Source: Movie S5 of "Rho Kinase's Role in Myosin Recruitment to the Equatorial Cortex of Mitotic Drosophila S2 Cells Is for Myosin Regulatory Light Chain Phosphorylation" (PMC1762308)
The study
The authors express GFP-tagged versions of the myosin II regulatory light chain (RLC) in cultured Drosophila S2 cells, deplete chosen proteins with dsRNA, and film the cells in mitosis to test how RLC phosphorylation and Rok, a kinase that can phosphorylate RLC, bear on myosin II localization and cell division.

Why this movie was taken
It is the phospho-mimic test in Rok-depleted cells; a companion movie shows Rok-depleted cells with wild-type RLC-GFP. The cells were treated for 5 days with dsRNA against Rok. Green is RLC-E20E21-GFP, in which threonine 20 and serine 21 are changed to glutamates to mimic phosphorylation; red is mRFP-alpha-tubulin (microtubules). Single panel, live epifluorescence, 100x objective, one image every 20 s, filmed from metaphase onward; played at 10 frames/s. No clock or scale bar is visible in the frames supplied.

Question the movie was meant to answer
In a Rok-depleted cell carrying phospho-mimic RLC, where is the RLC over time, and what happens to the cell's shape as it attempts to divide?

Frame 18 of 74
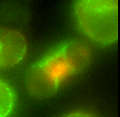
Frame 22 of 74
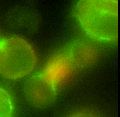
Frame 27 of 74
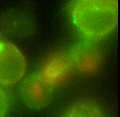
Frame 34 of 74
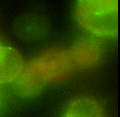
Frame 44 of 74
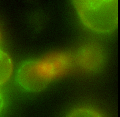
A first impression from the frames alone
A broad furrow makes a third, tubulin-rich compartment with a neck at each end. Frames: RLC arms border both daughter lobes in frames 18-23, and a broad tubulin-rich middle persists between two lobes to about frame 46, widening in frames 27-36 before tightening again. This is unlike a single progressively narrowing neck. Inference: myosin concentrated at the edges of a wide equatorial zone could pinch both edges and trap the midzone. Mimic myosin that cannot be switched off at the band edges, or weaker focusing of the ring with less Rok, might favour it. Superposition and defocus may exaggerate the compartment.

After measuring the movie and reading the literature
"Third compartment" is probably out-of-focus spindle midzone
In the one cell filmed, the apparent third body between the daughters shows two necks only in the microtubule channel and one neck in the myosin channel, so it is most likely a bright spindle midzone inside one broad furrow, blurred as the cell left focus.

No membrane marker or z-stack exists, so the cell outline is inferred from RLC-GFP in one plane of one cell.

As this Rok-depleted cell with phospho-mimic RLC enters anaphase, RLC gathers in a broad equatorial band. By frames 17-23 its edges flare along both rounded daughter lobes. Tubulin then forms a row: aster, bright midzone, aster. The first reader saw a third compartment with two necks. The row is real; the compartment is not supported.

The two channels disagree. In frames 23-30 the tubulin edge has two minima in 8 of 8 frames, the RLC edge in 0 of 8; shifting the axis by 2 px leaves green at 0 of 320. A model with one neck, a midzone and two asters reproduces this split. The green test has limits. It finds a synthetic compartment with a 4 px bulge in 20 of 20 trials when signal is cytoplasmic, but misses many when RLC is strongly concentrated at both necks. At frame 25 the right gap shows no axial RLC excess, so a miss there is unlikely, but a mild bulge stays possible.

Persistence to frame 46 fails: two tubulin minima occur in 0-1 of 16 frames 31-46, though blur could hide them. The widening coincides with lost sharpness, from about 2.3 (red) at frame 25 to 1.3 at frame 34, recovering by frame 54. Neighbours do not fade in step, which suggests tilt or lifting. The middle's share of RLC signal does not grow. Against a pure focus effect, blur leaves 2-5 px of width unexplained, and the green edge rises from 6 to 10 px by frame 42 before returning to 6. Slight real re-widening is open.

Other movies are few and mixed. Flared arms occur in both furrowing controls. S3, mimic without Rok dsRNA, has two tubulin minima in 5-6 of 9 frames, so Rok loss is not needed. It also has two RLC minima in 4 of 9 frames on one side and none on the other, which counts against a clean one-neck rule. Wild-type S1 has neither (0 of 13). Whether the mimic matters is untested. S2 and S4 do not furrow.

The paper prints this cell at 5:00 and 18:20 and omits the interval between; its text reports normal recruitment. Reviewed S2 work describes unstable rings after anillin loss and midzone compaction. Nothing new is established: most likely a broad furrow that marker distribution and defocus make look tripartite.

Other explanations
(1) True third compartment pinched at both band edges, about 0.07. For: two-sided RLC arms f17-23; two red minima in 8 of 8 frames; the green test is blind to small bulges with strong neck RLC. Against: green 0 of 8, axis jitter 0 of 320, no axial RLC excess at the right gap at f25, no filling.
(2) Slight real re-widening of a single neck (furrow relaxation), about 0.15 as a contributor. For: green edge 6 to 10 to 6 px (f34, f42, f50) and residual width after blur. Against: small, during defocus, one side, threshold varies by frame.
(3) A later pinch at the base of the right lobe: RLC arc in f50-63; also visible in Fig. 3B at 18:20. One cell; cause untested; about even odds. It is not a third compartment.
(4) Effect of the mimic or of Rok loss, about 0.03. Against Rok: S3, Rok not targeted, has the same tubulin pattern. Mimic: the pattern is in 2 of 2 furrowing mimic cells and 0 of 1 wild-type cell, far too few to judge; the paper reports no significant difference in RLC distribution.
(5) Repeated or spliced frames: frame differences smooth at 2.6-5.1; rejected.

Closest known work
PMC1762308 (opened): nearest; same cell and broad RLC band, reported as normal recruitment; the skipped interval is not described.
PMC7575755 (opened, passages): S2 review; anillin-depleted rings oscillate and may widen. Similar in possible furrow instability; different because anillin was not depleted and no side-to-side oscillation was seen.
PMC1894651 (opened, passages): S2 midzone marked by Polo::GFP, Pav::GFP compacting as the furrow ingresses. Same midzone structure; no shape claim.
PMC3080273 (opened, passages): S2 anaphase spindles with RFP-tubulin; background.
PMC5673306, PMC4029619, PMC7401816 seen as abstracts only.
Left as new: nothing established; a possible slight re-widening in one cell.

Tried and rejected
Half-max widths: each column scales to its own peak, so bright bodies distort them. Pure Gaussian blur as whole cause: leaves 2-5 px. Field-wide focus loss: neighbours do not fall together. Splice: none. My first statement that a true two-neck outline occurs in 0 of 2 other furrowing movies was by eye; the count gave S3 4 of 9 frames on one green side, so it is withdrawn. S3 is blocky from compression and its right daughter is out of focus, so that count is uncertain too. My first statement that the controls remove any link to the mimic is also withdrawn.

